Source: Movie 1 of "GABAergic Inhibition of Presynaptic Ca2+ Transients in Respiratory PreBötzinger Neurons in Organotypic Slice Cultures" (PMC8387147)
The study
The authors use calcium imaging in organotypic brainstem slice cultures from newborn NMRI mice. The cultures contain the preBötzinger complex (preBötC), a medullary region involved in generating inspiratory rhythm. They study calcium in its neurons and how GABA receptor drugs affect it.

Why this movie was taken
It is part of the comparison of calcium indicators, before any drug tests. Two different cultures are shown side by side, in grey scale, brighter when calcium rises. Left: Fluo-8, AM, a membrane-permeable dye loaded from the bath. Right: jGCaMP7f, a genetically encoded sensor under the synapsin promoter; in the paper it is delivered by injecting a retrograde AAV into the ventrolateral area on one side. The paper's text cites this movie when discussing jGCaMP7s, but the caption and label say jGCaMP7f. Activity is spontaneous; spontaneous recordings were made in high-potassium solution (8 mM). Wide-field imaging; the printed clock runs from 0.0 to 9.9 s over 100 frames (about 10 frames per s). Scale bar 25 µm.

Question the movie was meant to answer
Which structures can be seen with each indicator, and how does their fluorescence change over time?

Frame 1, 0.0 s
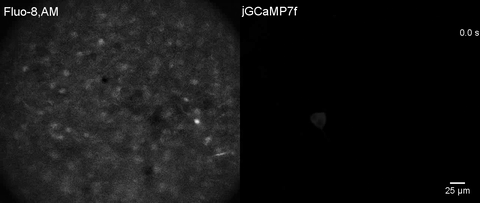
The preBötzinger complex is a medullary network whose neurons, in other preparations, excite one another through recurrent glutamatergic synapses to produce inspiratory bursts, while GABA and glycine neurons shape the pattern. The raised potassium used for spontaneous recordings depolarises the cells and favours firing. Spikes open voltage-gated calcium channels, and calcium then falls as pumps, exchangers and buffers clear it, so each indicator reports firing indirectly and with a lag. The movie asks which structures each indicator lets us follow.

Fluo-8, AM enters cells generally and is trapped once esterases cleave it, so neurons and glia can both load. Here it marks many small cell bodies above a diffuse haze, probably dye in neuropil and out-of-focus cells, with few processes resolved. One compact cell is much brighter, but a single frame cannot separate high calcium from heavy loading or poor health.

In the other culture, synapsin restricts jGCaMP7f to neurons that took up the virus. Only one is evident, a soma about 25 µm across with the faint start of a process. Its dim signal suggests low calcium, between events. The dark surroundings need not be empty: unlabelled cells are invisible, and quiet labelled neurites may be too dim to detect.

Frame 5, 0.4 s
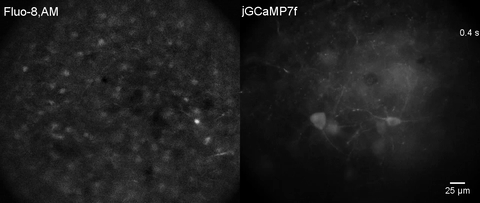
The jGCaMP7f neurons enter a shared calcium rise, most likely a spontaneous network burst. The large neuron rises first, by 0.1 s, then climbs more slowly after about 0.2 s without stopping; a spindle-shaped neighbour and a mesh of neurites emerge from 0.2 s and are climbing steeply at 0.4 s. Recurrent excitation could recruit cells in this staggered way, but the large cell may only seem to lead because its higher baseline, perhaps from stronger expression, makes a small rise easier to see.

The neighbour's process shows up at least as early as its soma, as expected where a large membrane area feeds a small volume. Beads along fine neurites are probably varicosities, and the spreading haze probably sums neuropil and out-of-focus cells. The dark surroundings were therefore full of quiet labelled neurons.

In the separate Fluo-8 culture, no soma shows a clear upward transient; its haze and several somata start to dim at 0.3 s, too briefly to interpret.

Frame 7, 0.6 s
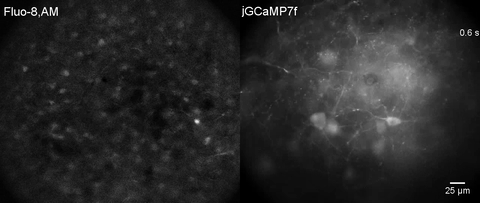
The jGCaMP7f network burst goes on: calcium stays raised and the signal climbs through 0.6 s in the spindle-shaped cell, several softly focused somata and the neurite mesh. The large neuron still brightens, but once the haze over it is discounted it gains little after 0.4 s, so it is approaching a plateau while its neighbours climb steeply. That weakens the idea that it led only because of a higher baseline and suggests an earlier response. The soma touching it overtakes it at about 0.5 s, so adjacent neurons follow different time courses within one event.

These curves need care. Fluo-8's fine grain persists from frame to frame, so that recording seems to be a running average of about a second, and the jGCaMP7f one probably is too. A continuing climb then shows calcium above its level a second earlier, not necessarily firing that is still growing.

In the Fluo-8 culture, the haze and many faint somata go on dimming, so the drop was not a flicker. This is probably calcium recovering after an earlier population event, though bleaching could contribute.

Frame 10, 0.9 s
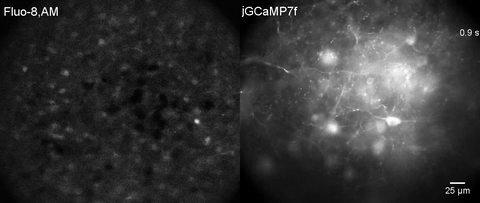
The network burst is still building in the jGCaMP7f culture, while the large neuron has begun to leave it. Above the haze, its calcium peaks at about 0.7 s and has lost about a third by 0.9 s, as the soma touching it and the spindle-shaped cell keep brightening. The two groups therefore differ in timing or duration. Because frames probably blend about a second, the late brightening shows that calcium stays high in the neighbours but cannot show how long they go on firing. Synaptic inhibition during the burst, the large cell's own potassium currents, or simply a brief response that began earlier could explain its exit; the movie cannot tell which. Beads grow brighter over one blurred soma and may be boutons contacting it, but overlap in depth would look the same. The spindle cell's dimmer centre fits a sensor mostly excluded from the nucleus.

In the Fluo-8 culture, a cluster of somata drops below the surrounding haze and appears as dark, cell-sized shapes. Such cell-specific dimming makes bleaching unlikely and favours recovery from earlier activity. The brightest cell barely changes, which suggests heavy loading or sustained high calcium.

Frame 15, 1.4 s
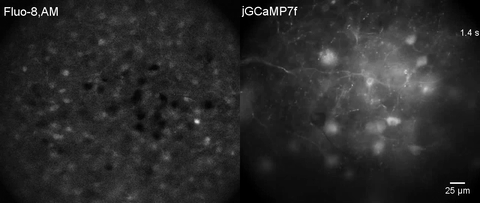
The network burst in the jGCaMP7f culture peaks near 1.0 s and then ends: neurites and haze fade quickly, most steeply after 1.2 s, as firing has probably stopped and calcium is cleared. Several somata stand out from the fading haze, but most reach half of their peak within about 0.1 s of it, so slower clearance from cell bodies is at best a small part of this contrast. The spindle cell and the beaded soma have also passed their peaks. A small ring-shaped neuron was below its surroundings until about 0.8 s, peaks at about 1.1 s and gains on the falling haze until 1.4 s, so it responds late and is not merely uncovered.

The large early neuron now appears as a dark soma with a dark process. Its calcium is probably low again, but a silhouette this complete suggests that a reference image was subtracted, making darkness mean "below that reference".

The same caution applies to the dark Fluo-8 somata, which stay dark while their surroundings brighten slightly. They need not be unusually low in calcium, though cell-specific dimming still argues against simple bleaching.

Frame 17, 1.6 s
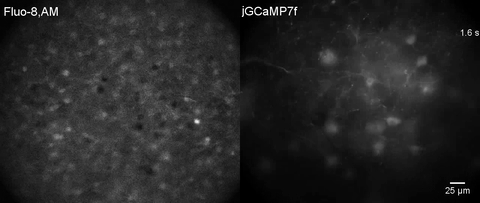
A new population event is probably starting in the Fluo-8 culture. Most of the cell-sized dark somata change little until 1.5 s, then brighten together by 1.6 s until they merge with the surrounding haze, which also rises. A jump this fast and this selective fits calcium entering as these cells begin firing, probably through shared synaptic drive. It also strengthens the idea that the dark phase was a calcium trough between bursts, whatever reference was subtracted, and argues further against bleaching. A few somata stay dark, so they may be recruited later, respond weakly or not take part. The brightest cell hardly changes, so it shows no sign of joining this rise.

The jGCaMP7f network keeps recovering. Neurites, beads, haze and most somata all lose about 40% of their signal in 0.2 s, and the late ring-shaped neuron only slightly less. Such a uniform rate suggests a shared limit, such as calcium unbinding from the sensor or averaging of frames, more than slower clearance in particular compartments. No neuron there visibly restarts.

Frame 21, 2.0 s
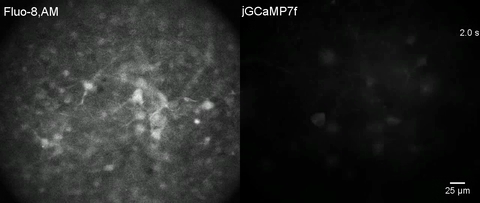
The Fluo-8 population event becomes a full burst, recruiting neurons that were invisible or dark a moment before. The haze and some processes rise by 1.7 s; several somata stand out by 1.8 s and brighten further to 2.0 s, the order expected if calcium enters neurites and neuropil first and builds more slowly in cell bodies. At least two somata that were dark at 1.6 s are now bright, strong support for a trough between bursts. Two dark neighbours of a brightening branched cell stay dark, so recruitment is uneven. Many small, steadily bright cells, including the brightest, do not join; they may be glia, inactive neurons or unhealthy cells. Fluo-8 can therefore resolve processes, but mainly during activity.

In the jGCaMP7f culture, neurites and haze become nearly invisible and most somata nearly so. The large early neuron then starts to brighten at 1.9 s and does so clearly at 2.0 s, while everything around it is still falling. A rise this quick suggests renewed firing, perhaps ahead of another burst, rather than simple unmasking.

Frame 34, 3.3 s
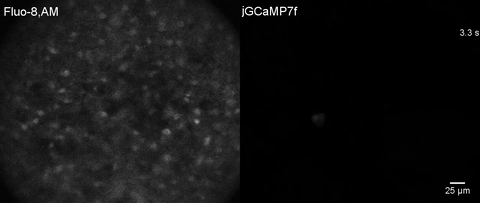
The large jGCaMP7f neuron is active on its own while its network rests. Its signal climbs until about 2.7 s, turns down at 2.8 s, falls steeply from 2.9 s and is mostly gone by 3.3 s. No other labelled neuron joins, and their remaining signal decays smoothly away, so the rise at about 1.9 s did not herald a network burst within this interval, as I had suggested. This neuron left the earlier burst early and fired again after it, so inhibition during bursts followed by release is a reasonable guess. Independent pacemaking would also fit, and one cycle cannot separate them. The real calcium transient was probably shorter than its 0.8 s climb, since frames seem to be averaged.

The Fluo-8 burst ends. Haze peaks at about 1.9 s and somata near 2.2 s; haze is clearly falling by 2.4 s, while somata hold their signal, and processes vanish by 2.9 s, slightly ahead of their cell bodies. By 3.3 s the active cluster is slightly darker than its surroundings, confirming a trough between bursts. Most small cells persist, but the brightest loses nearly half of its contrast over this second and a half, slowly and without following the burst.

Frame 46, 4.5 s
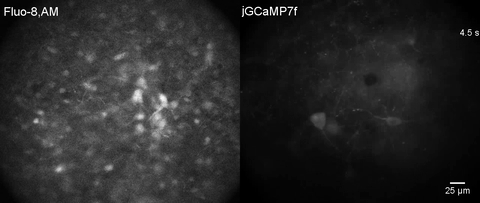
The large jGCaMP7f neuron again leads its network. After falling nearly dark by 3.8 s, it brightens from 3.9 s; its process and touching neighbour show faintly at 4.3 s, about 0.4 s later, and by 4.5 s the spindle cell, beaded neurites and haze have joined. Starting from near darkness, it led genuinely rather than through a high baseline. Its rises come about every 2 s (by 0.0, then 1.9 and 3.9 s), with the network following only the first and third. Since no visible network burst preceded this rise, release from burst inhibition is now less likely than intrinsic pacemaking or drive from a small rhythmic subgroup. In preBötC slices, weak "burstlets" occur in subsets of neurons without a full burst (PMC6964920); the 1.9 s rise may be one. One soma stays dark against the haze, perhaps unrecruited yet or inhibited.

The Fluo-8 cluster bursts again about 2.2 s after its last onset. Neuropil and processes surge by 3.9 s, somata brighten to about 4.3 s, and haze falls first by 4.5 s. Membership varies: the branched cell, bright in the last burst, barely joins. Two small cells brighten steadily through both trough and burst, so some non-bursting cells have slow calcium signals of their own.

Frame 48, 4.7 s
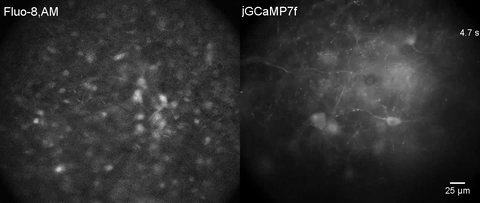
The jGCaMP7f network moves into a full burst, with recruitment spreading across much of the labelled population within 0.2 s. Haze, beaded neurites and a long, thin process brighten at each step, as do the spindle cell, several blurred somata and the neuron touching the large cell. This fits recurrent excitation building on itself.

The large neuron, which led, still brightens, but nearly all of its gain now comes from the haze around it. Its own calcium signal is close to a plateau by 4.7 s, as it was late in its rise in the first burst, and its descending process loses contrast. Its neighbours, which started about 0.4 s later, are still climbing steeply, so part of this difference may simply reflect its earlier start.

The soma that was dark at 4.5 s begins to fill in, with a faint ring around a darker centre by 4.7 s, so it is delayed rather than left out. It is probably the late ring-shaped neuron of the first burst, which would make recruitment order partly repeatable.

The Fluo-8 burst is ending: haze and processes dim while active somata fade more slowly.

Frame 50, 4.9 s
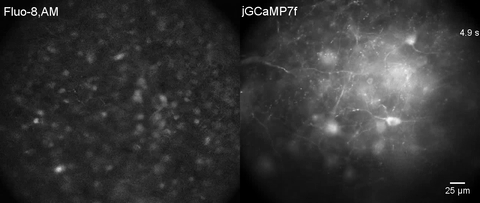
The jGCaMP7f network burst continues upward while the large neuron drops out. Above the haze, this neuron turns down at 4.8 s and has lost about 40% by 4.9 s, when its soma is only patchily visible. It thus turns down about 0.9 s after its rise began, as in its solo event without a visible network burst. The shared schedule argues against burst-time inhibition as the only cause, but it is weak evidence for a self-limiting current: if each frame averages about a second, any short transient would climb and then fall after about that long. What remains is that its calcium event is brief and starts, and ends, before those of its neighbours.

The touching soma, the spindle cell and several other somata brighten at each step, and faint peripheral neurites emerge, so more cells and neurites become detectable. The late neuron's ring brightens and its dark surround fills in, supporting a repeatable recruitment order.

In the Fluo-8 culture, neuropil and active somata sink further as calcium is cleared, leaving small cells prominent, including two that had brightened slowly. The dye thus labels many cells that take no visible part in the rhythm.

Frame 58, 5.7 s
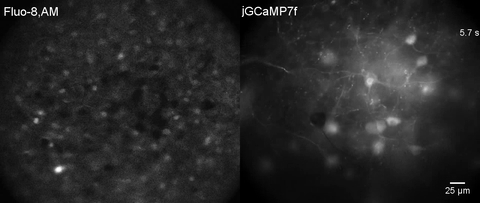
The jGCaMP7f network burst peaks at about 5.2 to 5.3 s and then collapses, just over 4 s after the first peak. Its climb of about 0.9 s resembles the first burst's, though averaging of frames could set that duration. Haze and fine neurites fade fastest after 5.4 s, and most cell bodies follow within about 0.1 s, so firing has probably stopped across most of the network.

Recruitment looks staggered almost to the peak. The ring-shaped neuron brightens strongly by 5.2 s, gains on the falling haze, and by 5.6 s stands out with several processes, confirming that it joins late in both bursts. A rounded soma beside the spindle cell's neighbour also emerges late. These cells may need more summed excitation, or may be released from inhibition as the burst wanes.

The large leader is already a dark silhouette at 5.2 s, so its calcium is low while its network's signal peaks. Early and late phases thus involve different neurons.

The Fluo-8 cluster sinks into another dark trough by 5.7 s, with no new burst visible. One small cell outside the cluster nevertheless brightens throughout this trough and is now the brightest, so its calcium rises on a time scale of seconds, apart from the bursts.

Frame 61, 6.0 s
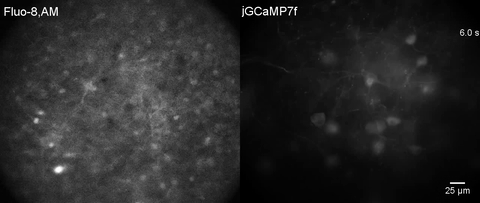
The large jGCaMP7f neuron starts its next cycle while the rest of its network is still recovering. Its dark silhouette blends into the fading haze as it begins to brighten at 5.9 s, and the soma stands out above its surroundings at 6.0 s, when every other soma and neurite is dimming. With calcium falling in the labelled network, that network is unlikely to be driving this rise. Rises seen by 0.0 s and then from 1.9, 3.9 and 5.9 s make a roughly 2 s rhythm that continues whether or not a network burst follows, which favours intrinsic pacemaking, though a small unlabelled rhythmic group could also drive it.

The Fluo-8 culture begins a third burst, again about 2.2 s after the last. Haze lifts slightly at 5.8 s and clearly by 5.9 s, as dark somata fill in. By 6.0 s the branched cell and its process reappear, along with other processes. This cell was bright in the first burst but hardly visible in the second, so a cell can nearly miss one cycle and rejoin the next. Its abrupt rises with bursts suggest a neuron; a few somata still lag.

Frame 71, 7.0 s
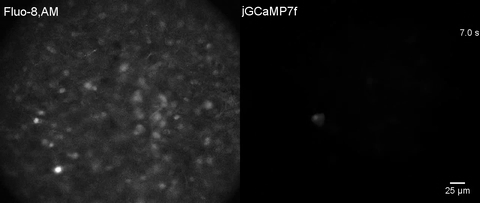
The large jGCaMP7f neuron completes a second solo event while its network goes quiet. Its calcium signal rises quickly to about 6.3 s, creeps up until about 6.7 s and is falling by 6.8 s, as every other labelled soma and neurite fades almost to black. The network has thus followed its first and third cycles but not those that began at 1.9 and 5.9 s. Each missed cycle began within about a second of a burst's end, so the network may still have been refractory, perhaps through depleted transmitter or slow potassium currents. In preBötC slices, stimulation fails to evoke a burst for about 2 s after a spontaneous one (PMC5827754). Four cycles are too few to establish a fixed ratio. The time course matches the first solo event, so the cell can end its activity without a visible network burst, but averaging of frames could set the length of the climb.

The Fluo-8 burst peaks near 6.3 s, after once-dark somata light up together by 6.1 to 6.2 s. Haze fades first, while cluster somata hold their calcium to about 6.7 s. The branched cell's process disappears by 7.0 s but its soma remains faintly visible, so it clears calcium like the other active neurons.

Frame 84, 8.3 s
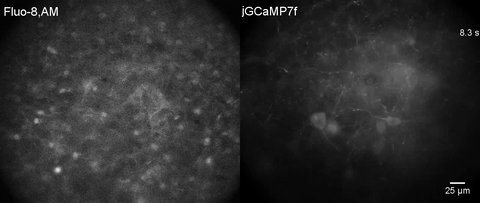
The jGCaMP7f network answers the large neuron's next cycle, as alternation predicted, but almost at once. This neuron's calcium falls almost to darkness by 7.8 s and its soma brightens at 7.9 s; a trace of haze may rise in the same frame, and haze and the touching neighbour are clear by 8.0 s. By 8.3 s the spindle cell, beaded neurites and haze are climbing. Its lead, about 0.4 s in the second burst, is now 0.1 s or less. So variable a lead fits a shared or distributed trigger better than this one cell driving the rest. The network has now joined every other cycle of its roughly 2 s rhythm. It failed when the cycle began within about a second of a burst's end and followed after 2.5 s or more, in line with the roughly 2 s refractory period reported in slices. The ring-shaped neuron is still dark at 8.1 s and shows only a faint ring at 8.3 s, so it lags a third time.

The Fluo-8 cluster completes its trough, its somata dark until about 8.1 s, then starts a fourth burst. Neuropil and processes surge by 8.3 s before individual cluster somata stand out, repeating the earlier order at an interval of roughly 2.3 s.

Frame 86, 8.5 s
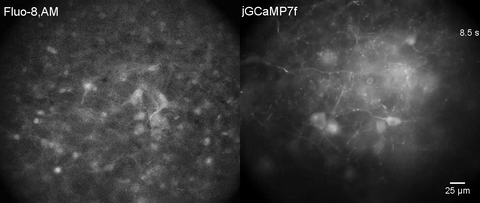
The jGCaMP7f network's third burst runs through largely the same sequence as before. Haze, beaded neurites and the spindle cell with its process brighten at each step, as do the beaded soma and a peripheral neuron with a short process, which fits recurrent excitation building on itself. The large leader is still climbing, but its touching neighbour climbs faster and has outshone it since about 8.3 s. The late neuron's ring brightens and begins to exceed its surroundings at 8.5 s, about 0.5 s after the haze appeared, close to the 0.6 s delay in the second burst. A similar order in three bursts suggests that connections or cell types bias it; in acute slices, recruitment order varies from cycle to cycle (PMC6129845), so three are too few to call it fixed. That ring lies within a dark, soma-sized area, so it may be the rim around the nucleus of a larger cell.

In the Fluo-8 culture, calcium now builds in cell bodies after the neuropil surge. Cluster somata, two rounded cells beside them and the branched cell with its process stand out by 8.4 s and sharpen by 8.5 s, so the branched cell participates again. Most small cells do not brighten, and the one that was brightest is slowly dimming.

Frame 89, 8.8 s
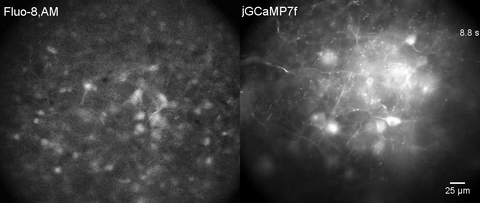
The jGCaMP7f network nears the top of its third burst, with the signal rising at every step, though by less each time, in haze, beaded neurites and nearly all visible somata, as expected while calcium stays raised. More cells also become visible: a soma at the edge of the brightest haze, barely visible at 8.5 s, is bright by 8.8 s, and a blurred neighbour emerges near it. The ring brightens steadily as its dark surround fills in, so this late neuron joins a third time.

Above the haze, the large leader turns down at about 8.8 s, while the neuron touching it and the spindle cell become very bright. That is again about 0.9 s after its onset. The repeat shows that its calcium event is consistently brief, but frames that probably average about a second would impose much the same delay, so it does not show how the event is ended.

The Fluo-8 burst has passed its peak. Haze and fine neuropil fade after 8.6 s, whereas cluster somata, the two rounded cells and the branched cell hold their calcium and stand out more clearly. Their greater contrast reflects signal that lasts longer in cell bodies more than new activity.

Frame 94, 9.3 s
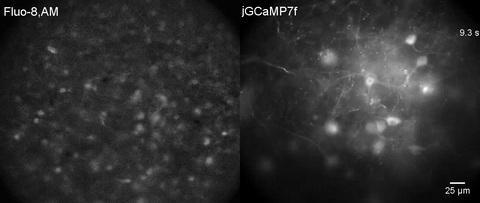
The jGCaMP7f network tops out at about 8.9 to 9.0 s and then shuts down. It peaks about 3.7 s after the second burst, somewhat sooner than the 4.2 s of the previous interval. Haze drops steeply from 9.1 s, probably as firing has stopped, while cell bodies and thicker neurites emerge from it, most of them falling within about 0.1 s of the haze.

The large leader falls first, turning down at 8.8 s and merging into the background by about 9.2 s while its touching neighbour is still bright, so early exit is now seen in all three bursts. The late neuron does the reverse: its ring holds near its brightest until about 9.1 s, and with its processes it gains contrast as the haze falls, so its calcium outlasts that of the network. The rounded soma beside the spindle cell's neighbour also gains late, as in the second burst. This repeated handover suggests that cell properties or wiring, rather than chance, influence the order.

In the Fluo-8 culture, the cluster and the branched cell lose calcium, with the latter's process gone by 9.3 s. A few dark somata reappear as the next trough approaches, while many small cells remain visible.

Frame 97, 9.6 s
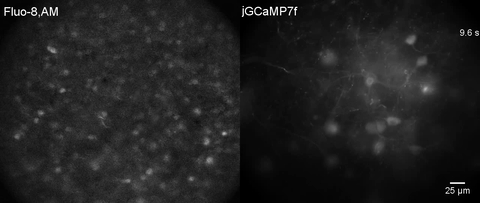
The jGCaMP7f network is now clearing calcium from its third burst, and even its latest recruit has stopped rising. The ring-shaped neuron dims at every step from 9.4 s, along with the somata, beaded neurites and haze. With no visible cell rising, firing has probably stopped or become sparse across the labelled population. Most cells and neurites now fade at nearly the same fractional rate, so sensor unbinding or averaging of frames probably shapes this tail as much as pumps and exchangers do. Haze has lost most of its signal, while somata and a few thick or beaded processes remain visible because they still exceed it. The fading ring sits inside a larger, dimmer outline, which fits a perinuclear rim but also a small cell overlapping a bigger one. No leader restart is visible; its roughly 2 s rhythm would bring the next one near 9.9 s.

The Fluo-8 cluster empties, but its somata only blend into the background by 9.6 s instead of turning dark as in earlier troughs, and haze is already lifting slightly. Small cells, one with a short curved process, stand out more as cluster activity falls, so they visibly do not follow the population rhythm.

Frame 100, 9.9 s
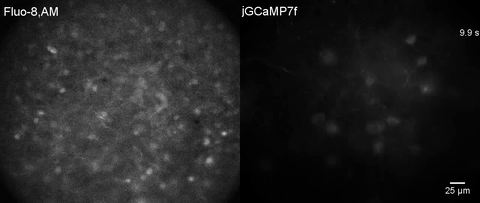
The large jGCaMP7f leader restarts as predicted: its soma reappears faintly at 9.9 s beside its touching neighbour while every other labelled neuron is still losing calcium. Its signal was already rising at 0.0 s, and further onsets at 1.9, 3.9, 5.9, 7.9 and 9.9 s make its roughly 2 s rhythm more convincing, although intrinsic pacemaking and drive from unlabelled cells remain indistinguishable. The recording ends before we can see whether the network skips this cycle.

The Fluo-8 culture begins a fifth population event. Haze lifts weakly at 9.7 s and clearly by 9.8 s, with patchy neuropil and a curved, process-like structure strengthening by 9.9 s. A few somata are starting to brighten, so neuropil again leads. This onset comes only about 1.5 s after the last, before the cluster had turned dark, and the event is still weaker than earlier bursts were at this stage. The roughly 2.2 s rhythm is thus less regular than I had suggested; the network can evidently re-excite sooner.

Together, the cultures show Fluo-8 reporting many cell bodies and collective neuropil activity, while jGCaMP7f resolves neurons and fine neurites mainly when they are active.

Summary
In preBötC networks, recurrent excitation is thought to gather firing into bursts, followed by calcium clearance and refractoriness. Raised potassium favours this activity.

In the jGCaMP7f culture, network bursts began near 0.1, 4.3 and 8.0 s and peaked near 1.0, 5.2 and 8.9 s. One large neuron rose about every 2 s: it was rising at 0.0 s, then from 1.9, 3.9, 5.9, 7.9 and 9.9 s. It led the second burst by about 0.4 s but the third by 0.1 s or less, fell before the network each time, and rose without the visible network at 1.9 and 5.9 s. A ring-shaped neuron came last. Haze, neurites and most cell bodies then dimmed almost together.

In the separate Fluo-8 culture, population events began near 1.6, 3.8, 5.9, 8.2 and 9.7 s. Neuropil peaked first and somata held calcium longer. Membership varied: a branched cell joined the first, third and fourth bursts but barely the second.

Some small Fluo-8 cells change slowly, apart from the bursts: the brightest at 1.6 s is much dimmer by 4.9 s, when another, which peaks near 6.3 s, is brightest.

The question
The movie answers this partly. Fluo-8 shows many small cell bodies at all times (0.0 s), of uncertain type. Haze, some processes and clustered somata fluctuate every 1.5 to 2.3 s (dark at 1.4 s, somata bright at 4.3 s, neuropil leading at 8.3 s).

jGCaMP7f shows almost nothing between events (3.8 s), though background subtraction may hide resting signal. During bursts it shows neuronal somata, long processes and beaded neurites (4.9 s).

Structures, periods and order of onset are clear, but kinetics are not. Fluo-8 frames appear to be running averages of about 1 s, and jGCaMP7f frames probably are too, so climbs of 0.8 to 0.9 s and slow decays need not be cellular. The indicators cannot be ranked: each has one culture with different labelling, and possible reference subtraction prevents comparing amplitudes. The 7f/7s naming conflict also remains.

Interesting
1. The large neuron rises about every 2 s, but the network follows only alternate cycles. It may be a pacemaker, or belong to a small rhythmic group; its variable lead argues against it alone driving the network. Skipped cycles began within about a second of a burst's end, which fits the roughly 2 s refractory period seen in slices (PMC5827754). The pattern is clear over five cycles; the cause is uncertain. Test: patch it, block fast synaptic transmission, then silence or stimulate it at different times after a burst.

2. Recruitment order is similar in three bursts: the leader falls before the peak, while the ring-shaped neuron exceeds its surroundings only about 0.5 to 0.6 s after the haze rises. This suggests differences in excitability or inhibition, although order varies between cycles in acute slices (PMC6129845), as membership does in the Fluo-8 culture. Test: longer unaveraged recordings, GABA and glycine receptor blockers, and post hoc transmitter typing.

3. Some small Fluo-8 cells brighten and dim over seconds, out of step with bursts. They may be astrocytes, up to a fifth of which show calcium fluctuations unrelated to neuronal rhythm in preBötC slices (PMC3198395); unhealthy cells or local focus shifts are alternatives. Confidence is low. Test: sulforhodamine 101 or GFAP labelling, focus controls and tetrodotoxin.

